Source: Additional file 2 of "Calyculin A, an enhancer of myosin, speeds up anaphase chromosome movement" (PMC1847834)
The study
The authors film living meiosis I spermatocytes of the crane fly Nephrotoma suturalis, perfuse them with drugs that alter myosin or actin, and ask whether myosin takes part in moving chromosomes. Calyculin A inhibits the phosphatase that dephosphorylates myosin light chain, so it should keep myosin active.

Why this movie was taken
It is an example of a cell given 50 nM Calyculin A during anaphase; another movie shows an untreated control. Single panel, phase contrast, no fluorescent markers; the cell is held in a fibrin clot. These cells have three pairs of autosomal half-bivalents, two of them in focus here, and two smaller univalent sex chromosomes. The printed clock runs from about 13:01:00 to 13:28:26; the drug goes in at 13:03:30, about 2.5 min after the first frame. Playback is 120 times real speed, roughly 4 s per frame. No scale bar.

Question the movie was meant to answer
How do the chromosomes and the cell as a whole behave before and after Calyculin A is added?

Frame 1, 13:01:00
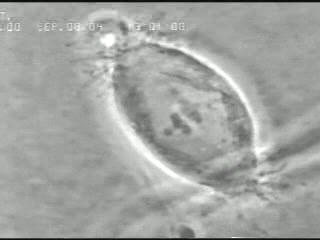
This is a living crane-fly spermatocyte in meiosis I, a cell that must send one half of each of its three autosomal pairs to each pole. In these cells, kinetochore microtubules link each half-bivalent to a pole, and once the partners disjoin they move apart. The two sex univalents normally lag near the equator and segregate later, and an actomyosin ring then cleaves the cell. Whether actin and myosin also help pull the chromosomes is the open question. Calyculin A should keep myosin light chain phosphorylated, so if myosin contributes, movement or cortical contraction may change. The drug also blocks PP1 and PP2A more broadly, so any effect need not be due to myosin alone.

The cell is still untreated and is probably at late metaphase. Two phase-dense autosomal bivalents lie side by side at the equator, each elongated along the spindle axis with its partners still joined, and the narrow clear gap lies between the two neighbours. A small round body beside them may be a sex univalent, but a single frame cannot settle that. The spindle excludes organelles, leaving a pale zone bordered by dark material that is probably mitochondria. The cortex is a smooth oval with no furrow.

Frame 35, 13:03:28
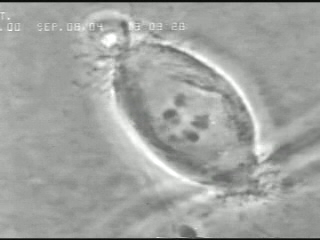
The spermatocyte enters anaphase I while still untreated. Both in-focus bivalents stay intact for about the first minute, then their partners come apart between roughly 13:02:00 and 13:02:20. Release probably follows separase cutting arm cohesin, which frees the chiasmata and lets the sister kinetochores of each half-bivalent be drawn to one pole.

The four half-bivalents now form two pairs moving apart along the cell's long axis, and the distance between partners' centres has grown by about 60% in one pair and roughly doubled in the other. Both bivalents split at nearly the same time and at similar speed, as expected from one cell-wide trigger. The movie cannot tell whether kinetochore microtubule shortening, poleward flux or actomyosin supplies the force. The small body beside the autosomes stays near the equator, supporting its identity as a lagging sex univalent. The cortex remains unfurrowed. Calyculin A enters within seconds, so this steady separation is the cell's own baseline.

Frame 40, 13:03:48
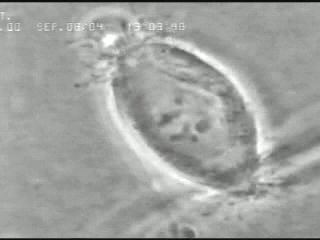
The spermatocyte has just met Calyculin A and shows no clear response in its first seconds of exposure. Its cortex remains a smooth, unfurrowed oval, and the organelle-free spindle zone keeps its mitochondria-rich border, so there is no sign of an abrupt, cell-wide contraction. This is unsurprising: the drug must first enter the cell and block the phosphatase, and phosphorylated myosin light chain must then build up.

The chromosomes remain inside the spindle, but some now appear as slender rods beside rounder bodies. Because the cell went out of focus during perfusion and returned at a probably different focal plane, this change does not show that the drug reshaped them. The rods may be half-bivalents seen side-on, with their arms extending from the kinetochores, or chromosomes from the third autosomal pair. Partner identities, and the sex univalent's, are therefore uncertain, and no change in separation speed can yet be judged. The chromosomes hold much the same arrangement once focus returns, too briefly to distinguish slowing from continued anaphase.

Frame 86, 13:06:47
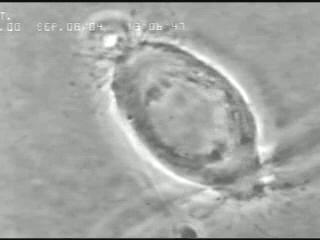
The half-bivalents keep moving apart under Calyculin A, and they speed up. For the first minute or so the two sets separate a little more slowly than before the drug. After about 13:05:17 the gap widens about twice as fast as in that minute, and also faster than in the untreated baseline, so that by 13:06:47 the sets sit at opposite ends of the organelle-free zone. Both sets advance, so this is not one-sided drift. In the untreated control cell, separation is fastest just after disjunction and then slows, without a later speed-up, so acceleration a couple of minutes after the drug suggests it enhances a poleward force. Faster poleward movement after Calyculin A is reported for these cells (PMC8218814).

Sustained myosin phosphorylation is a plausible cause, but blocked PP1/PP2A could also alter kinetochore microtubule depolymerisation, flux or spindle elongation. Tilting of the chromosomes' path into the focal plane could exaggerate the change.

The interzone clears and the pale zone looks rounder. Faint bodies left within it may be sex univalents, but they are too blurred to identify. The cortex stays unfurrowed, so any effect so far is on the spindle, without overt cell contraction.

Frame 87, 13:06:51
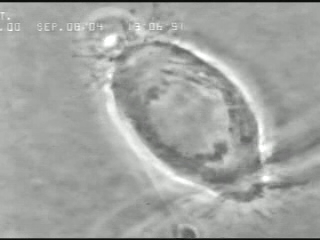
The spermatocyte does not visibly advance through anaphase in these four seconds. The two half-bivalent sets remain at opposite ends of the organelle-free zone, with no change in separation beyond what a focal shift could produce. Crane-fly autosomes usually move at well under a micrometre per minute, so even after the earlier speed-up little displacement is expected, and this interval cannot show whether the acceleration continues or has ended.

One body in the upper set fades while the lower set looks broader. Because the whole cell changes focus together, this probably brings different parts of the chromosomes into view rather than reshaping them. Thread-like organelles, probably mitochondria, still flank the spindle, so its boundary is intact. A faint body persists in the interzone and could be a sex univalent, but remains too blurred to identify. The cortex shows no furrow, and its slightly altered outline is not good evidence of myosin-driven contraction.

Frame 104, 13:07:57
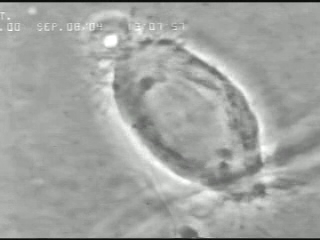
The half-bivalents continue poleward at both ends of the spindle under Calyculin A, widening the gap between the sets by roughly a fifth. Most of this gain comes by about 13:07:34, with little afterwards, so the fast phase seems to be tapering off. The chromosomes are probably nearing the poles, where shortened kinetochore fibres leave little distance to travel, but the poles are not visible and focus shifts around this time, so a true slowdown is uncertain.

The lower set, earlier a body with a strand along the spindle edge, becomes two compact bodies. Those are probably two half-bivalents seen end-on or gathering as they converge. Reaching this point about 5.5 minutes after disjunction fits enhanced poleward force, since untreated crane-fly anaphase usually takes longer, but does not identify myosin as the cause.

The interzone stays clear of organelles, with no identifiable sex univalent. The cortex shows no furrow, and its slightly narrower flanks are too small a change to separate from refocusing.

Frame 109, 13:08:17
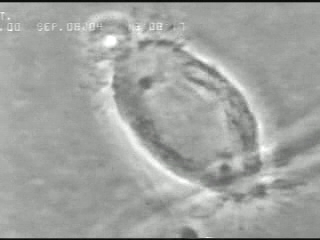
The half-bivalents hold their positions over these 20 seconds: the single body near one pole and the pair near the other are no farther apart than before. This fits the tapering noted earlier, with autosomes probably close to the poles, but at normal anaphase speeds so short an interval would add little, so an actual stop is not shown.

As focus passes through other depths of the cell, two small, dense bodies briefly appear side by side almost midway between the autosomal sets. They could be the sex univalents still waiting at the equator, so their earlier absence may only have been a matter of focal plane; small vesicles or granules are an alternative. If they are univalents, Calyculin A has not yet sent them poleward. A larger dense body near the lower pole at that depth may be the third half-bivalent.

The mitochondria-rich border persists and the cortex remains unfurrowed, so no overt actomyosin contraction is visible.

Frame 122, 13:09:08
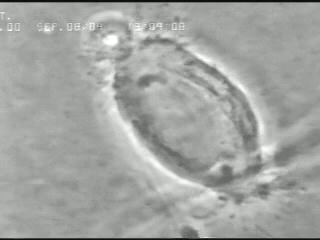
The autosomal half-bivalents have almost stopped separating. Over about 50 seconds the gap between the two sets grows by only a few percent, which is close to what refocusing could produce, compared with roughly a fifth during the minute or so before 13:07:57. This strengthens the earlier impression that the fast phase under Calyculin A has tapered off, probably because the kinetochore fibres are now short.

At one pole, the compact body gradually gains a sideways extension and becomes a curved bar. Neighbouring half-bivalents may be drawing together there, or a chromosome arm may be coming into focus. At the other pole, one body becomes denser and broader while its partner stays faint, which could also be focal.

Thread-like organelles, probably mitochondria, now form longer, more continuous strands along one spindle flank, so the organelle-free zone remains intact. The sex univalents cannot be identified among the faint, shifting interzone patches. The cortex remains unfurrowed, so there is still no overt actomyosin contraction.

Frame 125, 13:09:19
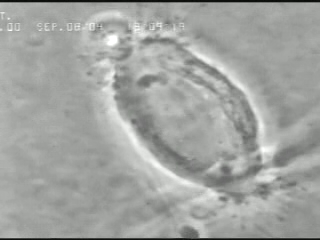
The spermatocyte shows no visible progress over these 11 seconds: the autosomal sets stay at opposite ends of the spindle, no farther apart than before. So short an interval cannot prove a stop, but it adds to the minute or so of almost no separation, which fits half-bivalents that have used up most of their poleward path.

The curved bar at one pole keeps its sideways extension, so that shape is not a momentary flicker, though it could still be one bent half-bivalent or two neighbours. At the other pole, the dense body now stands out a little more clearly from the dark cytoplasm behind it. That is probably a slight focal change, since its position holds.

Nearly six minutes into Calyculin A, the mitochondria-rich border still encloses the spindle, no sex univalent can be identified in the interzone, and the cortex has neither furrowed nor visibly contracted. Any myosin activation has therefore not yet produced overt cortical shape change.

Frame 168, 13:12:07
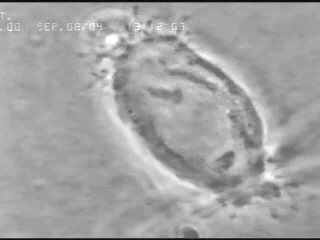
The half-bivalents reverse and move back toward the equator under Calyculin A. The upper set starts it: from about 13:09:40 its bar lengthens, the equator-facing end advancing while the poleward end stays put. After about 13:10:40 the whole upper bar moves and the lower set withdraws from the dark polar cytoplasm as its bodies become a compact wedge, so the gap shrinks by roughly a fifth to a quarter by 13:12:07. The cell stays nearly fixed, so drift does not explain this; refocusing or tilt could exaggerate it.

Untreated autosomes stay poleward, as in the control cell. In other Calyculin A-treated cells, backward movement is led by chromosome arms and stops when the tethers between partner telomeres are cut, because blocked PP1 keeps tethers elastic (PMC8218814). An end that leads and a bar that stretches fit such a pull, though no tether is visible here, and altered kinetochore-fibre or actomyosin force remains possible.

A small, out-of-focus pale spot also travels from near the equator toward the lower set between about 13:09:50 and 13:11:30. It is possibly a sex univalent seen away from its focal plane, moving on its own. Mitochondria-like strands along one flank regroup into a thicker rod. The cortex remains unfurrowed.

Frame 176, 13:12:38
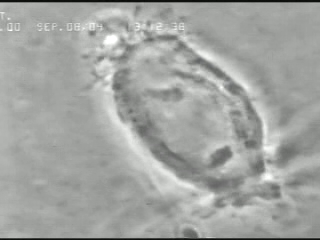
The half-bivalents have at most edged slightly closer under Calyculin A. The gap between the sets shrinks by roughly 5% in 30 seconds, mostly through the lower set shifting toward the equator, and the upper rod holds its place. That is close to what refocusing could produce, so the backward movement is slowing, or continuing too slowly to resolve. No renewed poleward movement is visible.

At another depth, the lower set appears as two touching bodies, supporting the idea that its wedge is two half-bivalents drawn together. Two small, dense bodies also come into focus, each under half the size of a half-bivalent: one at the original metaphase plate, the other well over toward the lower set. They are stationary for the 20 seconds in view. If they are the side-by-side pair seen near 13:08, one has since left the equator, probably the body that crossed the interzone earlier. They are probably the sex univalents, which in Calyculin A-treated cells move erratically along the spindle axis instead of waiting at the equator (PMC8218814), but granules remain possible.

The mitochondria-rich border persists and the cortex remains unfurrowed.

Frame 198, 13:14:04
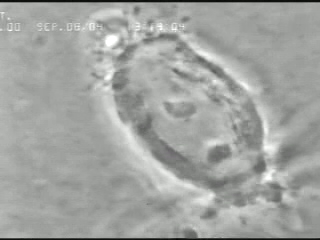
The half-bivalents resume moving backward under Calyculin A, so the slowing noted at 13:12:38 was only a pause. The gap between the sets shrinks by roughly 30%. The upper set travels steadily toward the equator from about 13:13:00, while the lower set barely moves until a small late shift. The cell stays in place, and movement this large and sustained is hard to put down to refocusing, although spindle tilt could exaggerate it.

The asymmetry suggests that the two sets differ in how firmly their kinetochore fibres hold them, or that the upper fibres are lengthening. Tethers between partner arms could pull on both sets yet move mainly the one that yields; altered actomyosin force remains possible. The upper rod becomes a shorter, broader crescent, its convex side leading. That could mean bending or rotation under load, or two neighbouring half-bivalents seen together.

A small, blurred body leaves the old metaphase plate and moves about a ninth of the cell's length toward the lower set by roughly 13:13:45, ahead of the upper autosomes. It starts where one of the two small bodies lay, so it is probably a sex univalent moving independently. Organelle-rich cytoplasm along both flanks encroaches slightly on the spindle zone, perhaps partly focal. The cortex remains unfurrowed.

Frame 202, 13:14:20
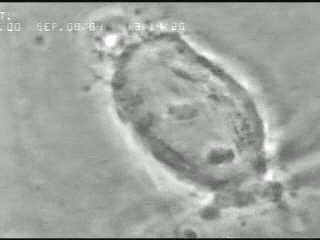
The half-bivalents make no resolvable progress in these 16 seconds under Calyculin A. The gap between the sets narrows by only about 3%, within what refocusing could produce, so this neither extends nor ends the backward movement. They have not resumed poleward travel.

At another depth, two small, dense bodies lie close together, both between the original metaphase plate and the lower set, holding their positions while in view. One lies where the blurred body was heading during the last minute, and the other has hardly moved, so both have now shifted toward the same pole. That argues against an orderly separation to opposite poles. If they are the sex univalents, as their size suggests, they have left the equator in the way reported for other Calyculin A-treated cells, where univalents wander along the axis (PMC8218814); granules remain possible.

The lower set now shows as a bar across the spindle axis, thicker at one end, which fits two half-bivalents side by side in a different focal plane. The mitochondria-rich border persists, and the cortex remains unfurrowed.

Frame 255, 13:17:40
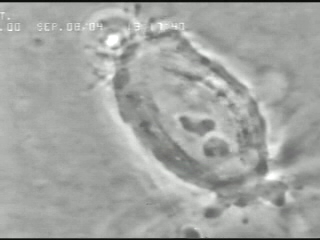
The two half-bivalent sets come back almost together under Calyculin A. The distance between their centres falls by over 40%; most of the loss comes by about 13:15:30, then the approach slows and from 13:16:05 they barely close further, with their facing edges nearly touching. The upper set again travels farther, while the lower set makes a smaller, early shift.

The upper set now lies beyond the original metaphase plate. Simple relaxation to the equator would not carry it there, so a pull toward its partners is more likely, probably from arm tethers kept elastic by phosphatase inhibition, outweighing the pull of its own kinetochore fibres. Its chromosomes bend into a V pointing at the partner set, as arms leading the movement would produce, and the V flattens once movement slows. Altered actomyosin force remains possible.

Organelle-rich cytoplasm thickens along one flank, narrowing the spindle zone. On the opposite flank, a pale rounded lobe grows out from the cell edge between about 13:15:45 and 13:17:20. Because it expands in place against the cortex, it is probably a bleb, which would mean local weakening of the cortex or raised internal pressure, possibly from contractile tension. There is still no furrow.

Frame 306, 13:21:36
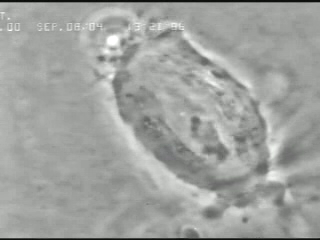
The two half-bivalent sets stop being distinct and settle into one loose cluster, nearly 18 minutes into Calyculin A. The V-shaped upper set bends more sharply over the first half minute, so its flattening noted at 13:17:40 did not last. By 13:18:53 it appears as two bodies, probably neighbouring half-bivalents: a rod roughly along the spindle axis and a rounder body close to the lower set, with the clear gap there largely lost. The arrangement then barely changes until 13:20:30, and by 13:21:06 the rounder body has faded into its surroundings. Part of this is probably refocusing, so physical contact or fusion is not shown.

The sets do not spring apart again. In other Calyculin A-treated cells, cutting the tethers often lets backward-moving chromosomes head poleward again (PMC8218814), so persistent arm tethers may be holding these against a surviving poleward force. Weakened kinetochore fibres would also leave them stranded.

Organelles along one flank lose their strand-like order and spread into patches beside the chromosomes, perhaps partly focal. The bleb on the flank persists, and the cortex remains unfurrowed.

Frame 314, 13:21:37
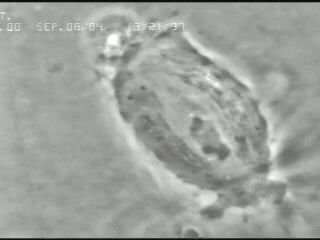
The half-bivalents stay stalled in one loose cluster: the remaining upper body and the two-lobed lower bar keep their spacing over these 30 seconds, with no return to poleward travel or further approach. That is too short to distinguish a balance of tether and kinetochore-fibre forces from chromosomes under little force at all.

A brief view at another depth shows a single compact oval at the lower set, possibly the third half-bivalent or another face of the same bar. Grey material still lies between upper and lower bodies, so the rounder half-bivalent that faded is probably there out of focus.

Mitochondria-like threads again run parallel to the spindle along one flank, so the earlier loss of strand order was at least partly focal, and the spindle boundary is probably not failing. The cortex remains unfurrowed, about 18 minutes into Calyculin A.

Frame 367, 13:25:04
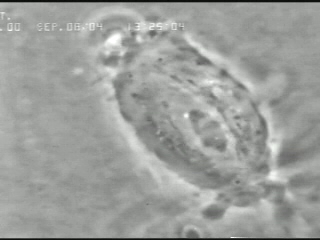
The half-bivalents remain trapped in one cluster under Calyculin A, and the cluster as a whole shifts slightly toward the upper pole. The upper and lower bodies both move by roughly a twentieth of the cell's length, mostly after 13:23:20, while the cortex stays in place. Their spacing changes only within measurement error, so this is not renewed anaphase. Bodies moving together may be coupled by tethers or entangled arms, but the spindle could also be carrying them passively, and refocusing may contribute.

Grey bands become clearer between the two ends, probably the rounder half-bivalent and neighbouring arms returning to view. The end bodies lose contrast, which is more likely focal than good evidence of decondensation.

Mitochondria-like threads and granules now sit closer around the cluster, narrowing the clear zone. The spindle may be shrinking or losing its ability to exclude organelles, though depth matters here too. More than 21 minutes into the drug, the cortex still has no furrow, so the expected myosin activation has not produced visible cleavage.

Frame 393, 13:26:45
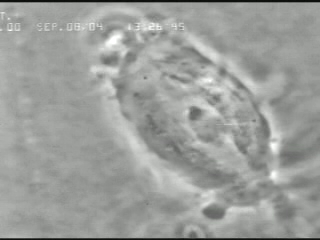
The half-bivalents remain trapped together more than 23 minutes into Calyculin A, with no return to poleward travel. The upper body holds its place, so the cluster's earlier shift toward that pole has not clearly continued. The lower end lies slightly nearer to it, mostly late in the interval, but its blurred edges and the changing focus make a real approach uncertain. Remaining tether tension could draw it in, though slack kinetochore fibres would also leave the chromosomes stranded.

The lower half-bivalents and the material between the two ends merge into a faint grey mass, while the upper body becomes compact and dense. Chromosomes decondensing throughout the cell should all lose density, so a tilted cluster or focal difference explains this better.

A pale, organelle-poor zone now shows between the cluster and the lower pole, which weakens the earlier suggestion that the spindle is losing its ability to exclude organelles. The cortex remains unfurrowed, and no sex univalent can be identified.

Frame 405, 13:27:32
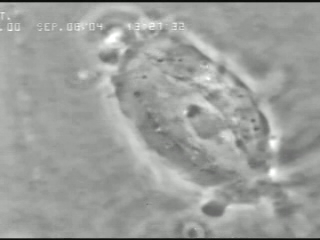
The half-bivalents stay stalled near the middle of the cell, 24 minutes into Calyculin A, with neither renewed poleward travel nor further collapse. The upper dense body moves toward its pole by no more than refocusing could produce.

Beside it, the faint grey mass gradually gains a smooth, rounded outline with a pale rim. It is most likely the lower half-bivalents and intervening arms, packed together and slightly out of focus. A nucleus re-forming around them is an alternative, but no envelope is resolved. It would also be surprising, because nuclear reassembly normally needs the PP1 and PP2A activity this drug blocks. The upper body stays dense, which argues against general decondensation.

Along the flank nearest the cluster, some thread-like organelles give way to small, dark granules. Mitochondria may be fragmenting, or granules may be entering the focal plane. The cortex remains an unfurrowed oval, so cytokinesis is still not visible.

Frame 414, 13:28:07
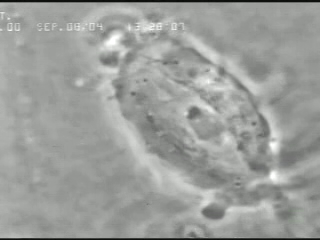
The half-bivalents remain stalled as one cluster, with no resolvable movement in 35 seconds, nearly 25 minutes into Calyculin A. The dense upper body and the grey mass beside it keep their positions and spacing, so any remaining tether pull and kinetochore-fibre force are either balanced or too weak to move them.

The grey mass keeps its blunt, slightly angular outline and pale rim, so it is a lasting structure rather than a momentary blur. Packed half-bivalents and arms remain the likeliest reading, as no nuclear envelope is resolved.

Small organelles do change around this still cluster: flank granules shift or fade, while threads, probably mitochondria, show again along the opposite flank. Some of this is focal, but it gives little support to the earlier suggestion of mitochondrial fragmentation. The cortex is still unfurrowed, so prolonged drug exposure has produced no visible cleavage.

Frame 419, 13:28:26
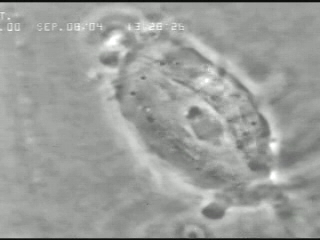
The half-bivalents end the movie still stalled near the cell's middle, almost 25 minutes into Calyculin A. Over these last 19 seconds the dense upper body and the adjoining grey mass keep their positions and spacing. The mass's outline becomes slightly crisper along the flank nearest the organelle-rich cytoplasm, probably through focus. With no envelope resolved, packed half-bivalents and arms remain likelier than a re-forming nucleus. Small granules near the upper pole and along the flanks still shift a little, which hints that the cytoplasm is mobile and the cell is not simply rigid and dead.

The cell is now about 8% wider across its middle than before the drug, its phase halo has faded to under half, and the flank still carries its bleb. The untreated control cell kept its halo and was narrowing at the waist by a comparable time, so this cell has probably flattened or swollen instead of preparing to cleave.

Overall, this cell began anaphase normally, separated faster after the drug, then reversed and never recovered; its cortex never furrowed. Phosphatase inhibition therefore probably altered the balance of forces on the chromosomes, but this single cell cannot separate myosin from persistent tethers or altered kinetochore fibres.

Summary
In crane-fly spermatocytes, kinetochore microtubules normally draw autosomal half-bivalents to opposite poles, the sex univalents follow later, and an actomyosin ring cleaves the cell. Calyculin A should keep myosin light chain phosphorylated, but it also blocks PP1 and PP2A generally.

This untreated cell held its bivalents intact until about 13:02:00, when the partners disjoined and separated steadily. Calyculin A entered at 13:03:30. Separation was a little slower at first, then about twice as fast after 13:05:17. It tapered from 13:07:34, with the sets at opposite ends of the spindle under 6 minutes after disjunction; the control cell needed about 18. After a plateau they moved back: the upper set's equator-facing end led from about 13:09:40, both sets closed from about 13:10:40, paused near 13:12:38, then closed rapidly until about 13:15:30, mostly through the upper set. By 13:21 they formed one loose cluster, which stayed stalled to 13:28:26. Two small bodies, probably the sex univalents, left the equator toward one pole. The late grey mass beside the dense body has uncertain identity. The cell never furrowed; it widened slightly, lost much of its phase halo and formed a bleb. Arm tethers could explain the return, but neither tethers nor kinetochore fibres are visible.

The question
The movie answers this partly. Before the drug, partners disjoined and separated normally in an unfurrowed cell (13:01:00–13:03:28), but this baseline lasts only about 90 seconds after disjunction. Afterwards they probably sped up (13:05:17–13:07:57), then clearly moved backward (13:09:40–13:17:40) and did not recover (13:21:37–13:28:26). The cell as a whole broadened by about 8% and blebbed (from 13:15:45) instead of cleaving.

The reversal is clear. The acceleration is less certain because focus changed at perfusion, but the control shows no similar speed-up. The absent furrow is weak evidence: the control began to furrow about 23–24 minutes after disjunction, and this movie ends only about 26 minutes after. The results fit altered force on chromosomes, but one cell and a broad phosphatase inhibitor cannot show that myosin is responsible.

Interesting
Unequal, arm-led return. The upper set travelled much farther, stretched toward the equator first (13:09:40–13:12:07), then bent into a V facing its partners (13:14:20–13:17:40). In other Calyculin A-treated cells, cutting tethers or arms stops such returns, and blocked PP1 appears to keep tethers elastic (PMC8218814). The asymmetry is fairly sure, its cause is not. Cutting one pair's tethers in such a cell, with labelled tubulin, would show whether pull or yielding fibres set the difference.

Speed-up before reversal. Separation accelerated, stalled for two to three minutes, then reversed. Poleward force may rise early and later be outweighed by a backward pull. I am moderately confident in the sequence, less in the acceleration. Test with three-dimensional tracking in many cells, with myosin inhibited before Calyculin A, and with a more myosin-specific activation.

Sex univalents leaving early, both the same way. Two small bodies lay side by side at the equator near 13:08, and by 13:14:20 both lay toward the lower pole; one was followed moving there (13:12:38–13:13:45). In the control, a univalent still sits at the equator when furrowing begins. I am moderately confident of their identity. Labelled DNA and kinetochores, followed in depth, would confirm it and show which fibre moves them.

